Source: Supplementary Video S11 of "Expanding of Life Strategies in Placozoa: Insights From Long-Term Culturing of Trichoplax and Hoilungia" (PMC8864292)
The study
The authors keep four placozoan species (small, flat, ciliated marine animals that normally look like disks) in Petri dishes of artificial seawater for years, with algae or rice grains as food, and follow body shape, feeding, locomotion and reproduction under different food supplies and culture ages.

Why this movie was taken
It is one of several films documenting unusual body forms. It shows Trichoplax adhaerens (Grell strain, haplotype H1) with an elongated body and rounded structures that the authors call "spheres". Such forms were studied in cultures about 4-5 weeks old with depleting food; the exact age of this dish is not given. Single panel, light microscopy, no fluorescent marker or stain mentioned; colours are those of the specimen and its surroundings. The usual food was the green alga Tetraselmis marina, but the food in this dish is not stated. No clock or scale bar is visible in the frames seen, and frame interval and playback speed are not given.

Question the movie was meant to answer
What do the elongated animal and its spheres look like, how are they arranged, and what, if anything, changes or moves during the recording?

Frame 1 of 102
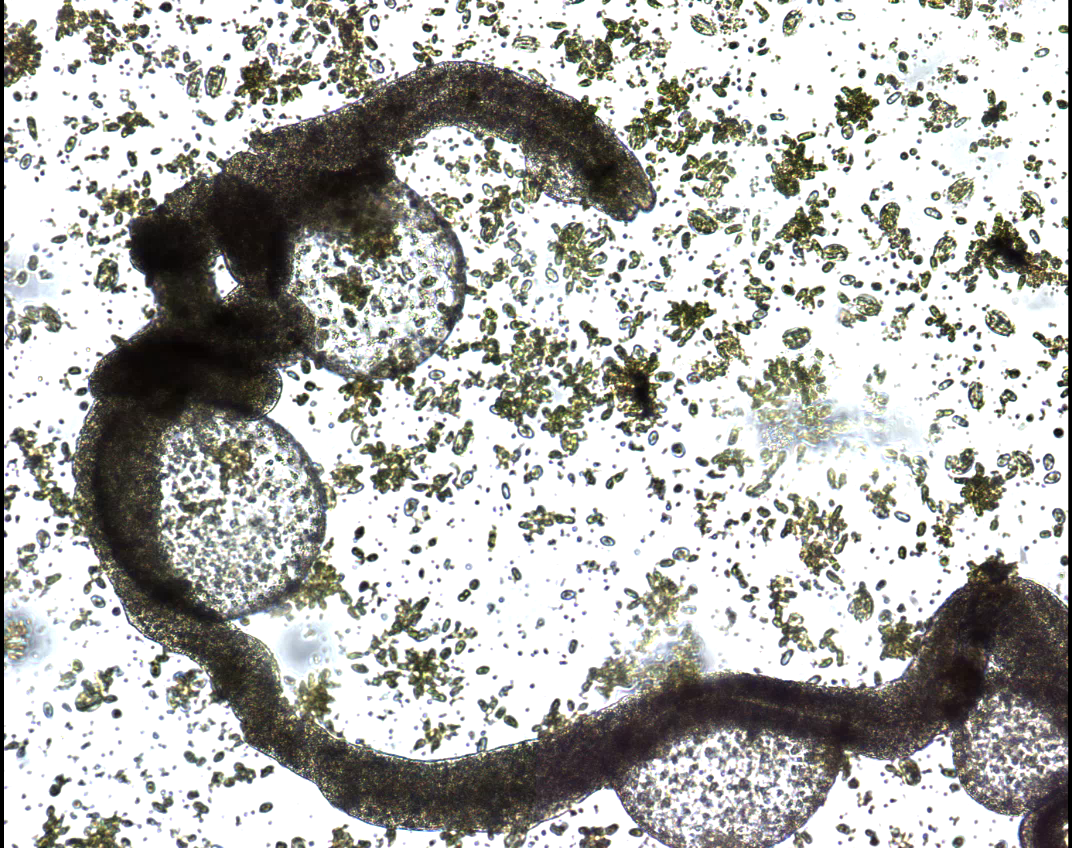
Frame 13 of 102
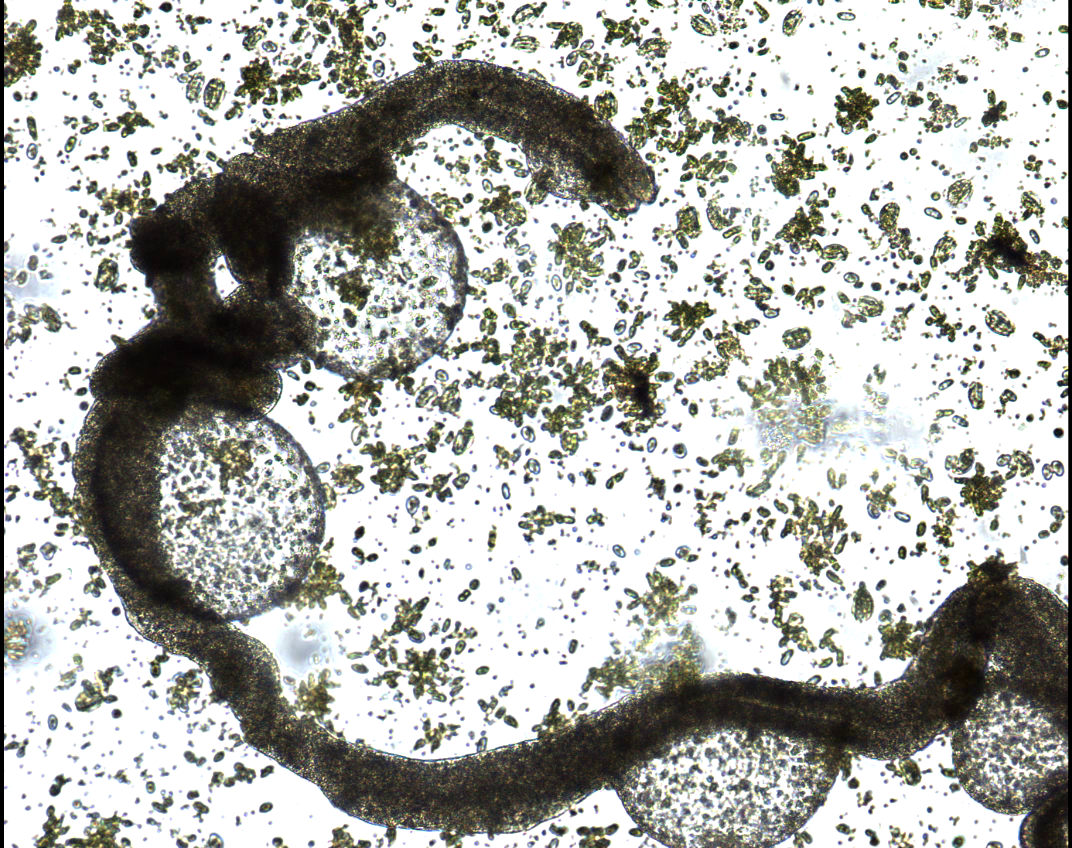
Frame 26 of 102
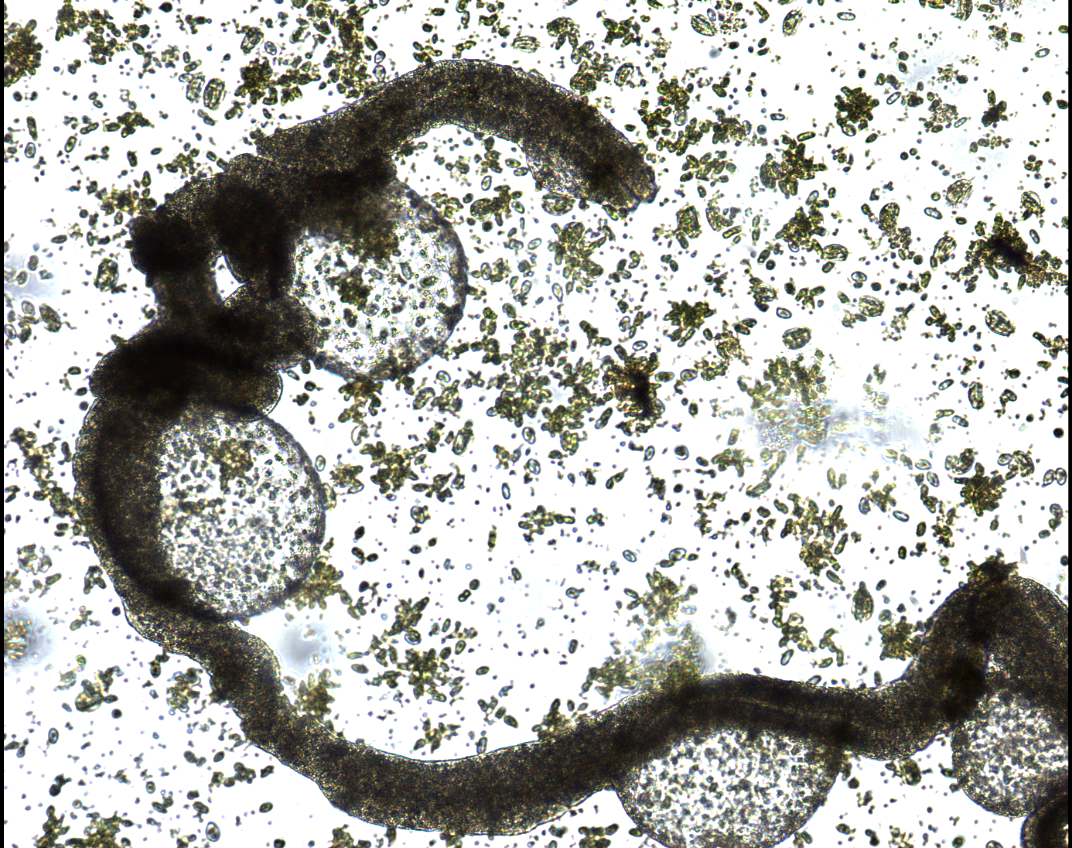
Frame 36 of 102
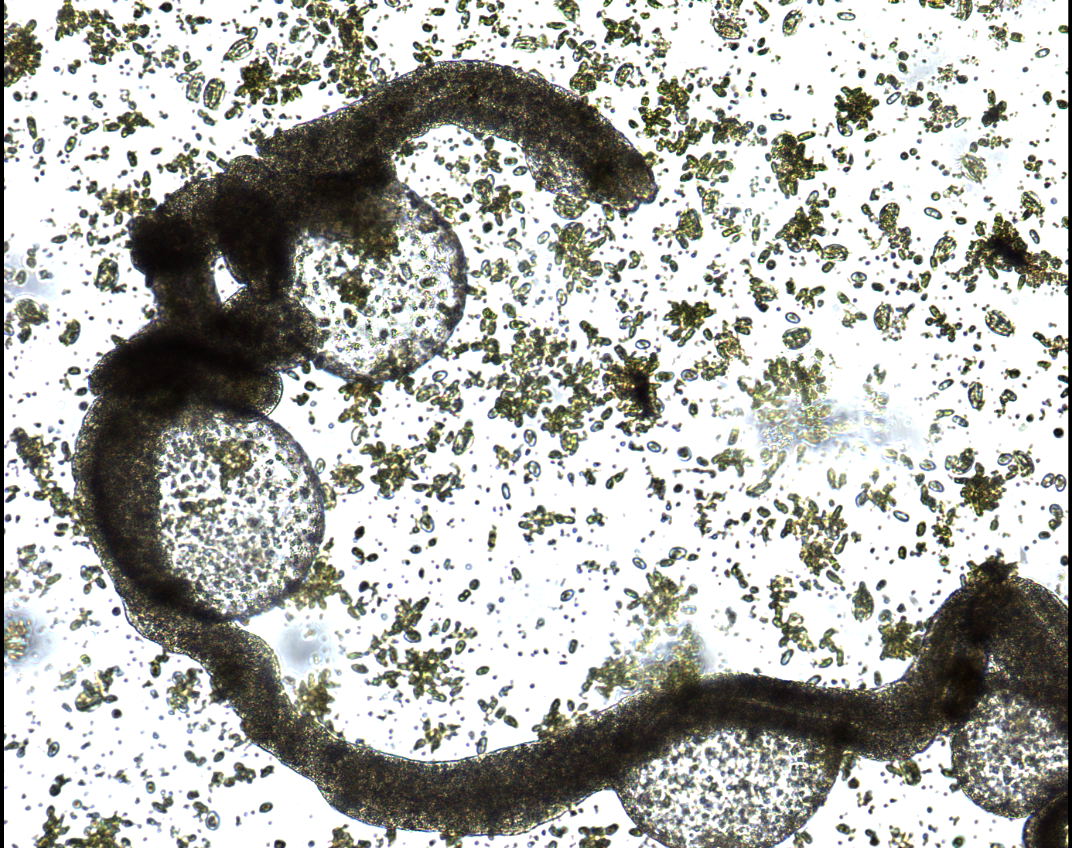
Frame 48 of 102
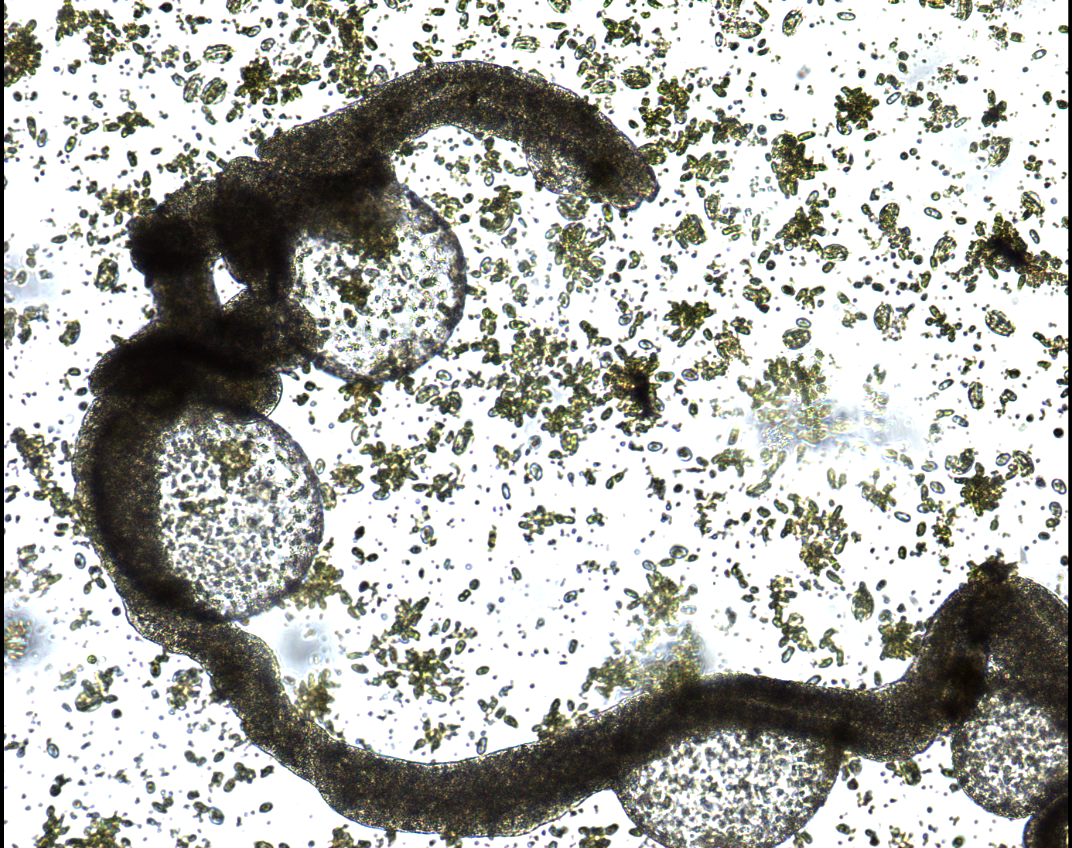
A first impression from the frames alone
The first sphere shifts outward past algal clumps that stay fixed to the dish. Seen: the outer wall and, according to the notes, many speckles move outward, mostly after frame 59, while the coarse clumps seen in the sphere hold their place. Nearby algae are not visibly dragged. Inference: the clumps are probably seen through the sphere. The part crossing them may be lifted off the dish, or may slide without sticking to or sweeping the algae. A sphere that passes over food without disturbing it is probably not acting as a feeding surface at that moment. This argues against reading the clumps as enclosed food.

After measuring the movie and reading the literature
Hollow sphere slides over algae that stay put
In one hollow bubble of tissue on an elongated placozoan, the wall shifts sideways while the large clumps that seem to lie inside it stay fixed to the dish, so they are probably algae seen through the bubble, although their depth was not measured.

The depth of the clumps is untested: a movie at one focus cannot show it, and no alga was followed from outside the sphere to a visible place behind it. What is seen is relative motion in 1 of 3 measured spheres of one animal.

The dish does not drift. The right wall of the sphere nearest the free end is nearly still until about frame 47-51, then advances about 10 px by frame 102. Of 183 overlapping patches tracked inside, 130 move more than 4 px, 29 stay within 1.5 px and 24 fall between. Of five objects matched whole, all end within 0.8 px of their start, but only three are well matched throughout: the main clump, an oval alga-like cell and an upper brown clump. Those three stay within 0.6 px on each axis. Averaging in dish coordinates sharpens clumps and outside algae together; averaging in the moving frame sharpens the specks.

The likeliest reading, about 85%, is that these clumps are algae on the dish seen through a thin, transparent dorsal sphere. The main rival, about 12%, is that they lie inside on a lower wall stuck to the dish. Video12 gives one supporting repeat: a sphere moves about 15 px over clumps that stay in place. The other spheres here show no clean separation, and Videos 8, 9 and 10 lack the algae for the test.

The feeding argument fails as stated. In Video12 the flat animal also passes over algae that stay in place, and feeding in Trichoplax is external digestion below the ventral surface. So undisturbed algae do not distinguish feeding from non-feeding. The sphere is probably non-feeding because the authors derive it from the upper layer and assign feeding to the lower layer, and because algae on the dorsal surface of ordinary animals are not lysed (PMC4558020). Feeding by the sphere itself was not tested. Nor is contact excluded: one rim particle is carried or covered, while a fixed clump and an algal chain stay. Lifting and light sliding remain undecided.

The source passages and figures I viewed do not report the sliding. Fig 7f appears to be this animal with the background blacked out but speckles kept inside the spheres, so some may be background. The bacteria claim rests on other, isolated spheres and is not affected. What is left as new is a small see-through correction, expected from known hollow dorsal spheres.

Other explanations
1. Clumps lie inside the sphere on a lower wall stuck to the dish while the upper wall slides or rolls: about 12%. For: one projection gives no height; no alga was followed from outside to inside; not every patch fits two groups (24 of 183 in between). Against: static pieces look like the outside algae; the same static clumps appear under the flat body and one sphere in Video12.
2. Clumps are cells in the sphere wall, such as fiber cells with brown inclusions: about 2%. For: spheres contain brown cells. Against: wall cells should move with the wall; the 3 well-matched objects do not.
3. Drift, focus change or compression: <1%. Background drift is at most 0.05 px and motion is continuous. Frozen compression blocks would not keep an oval and two clumps still among specks moving smoothly 6-30 px away.
4. The sphere expands in place (a rival for the motion, not for the clumps). Left specks also move right and down by 6-7 px, so translation dominates; the larger shift on the right (9-11 px) leaves some expansion or rotation possible.

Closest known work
Nearest: PMC8864292 (opened in passages, source): same animal; spheres hollow, dorsal, lower layer feeds. Left as new: only the measured relative motion in 1 sphere and the caution that some speckles in it are background.
PMC4558020 (opened, passages): algae on the dorsal surface are not lysed; external digestion is ventral. Ordinary flat animals, no spheres.
PMC8639732 (opened, passages): ventral feeding, thin dorsal epithelium, food remnants in fiber-cell phagosomes; no sphere motion.
PMC6475577 (opened, passages): 30-40 micron dorsal buds under ethanol treatment, attached to the dish bottom; smaller and differently caused.
PMC6737977 (search abstract only): digestive enzymes in ventral lipophils.

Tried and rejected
Direct matching of frame 1 to 102 gave many false jumps; replaced by chained forward-backward tracking. Automatic rim edge at 0, 45 and 100 deg locked on other objects and was discarded; at 115 deg the rim moved only 94.2->98.0 px. Sphere 2: 295 of the 360 inside patches move under 6 px from the histogram's lower bins being broad, with no clean gap between static and moving, median +0.3, +0.8 px; sphere 3 is likewise a continuum, median -0.9, +1.4 px. Checks (error) and 26 (no output) were redone in 32-33. Colour was weak evidence. The Video12 free sphere moves only about 1 px.

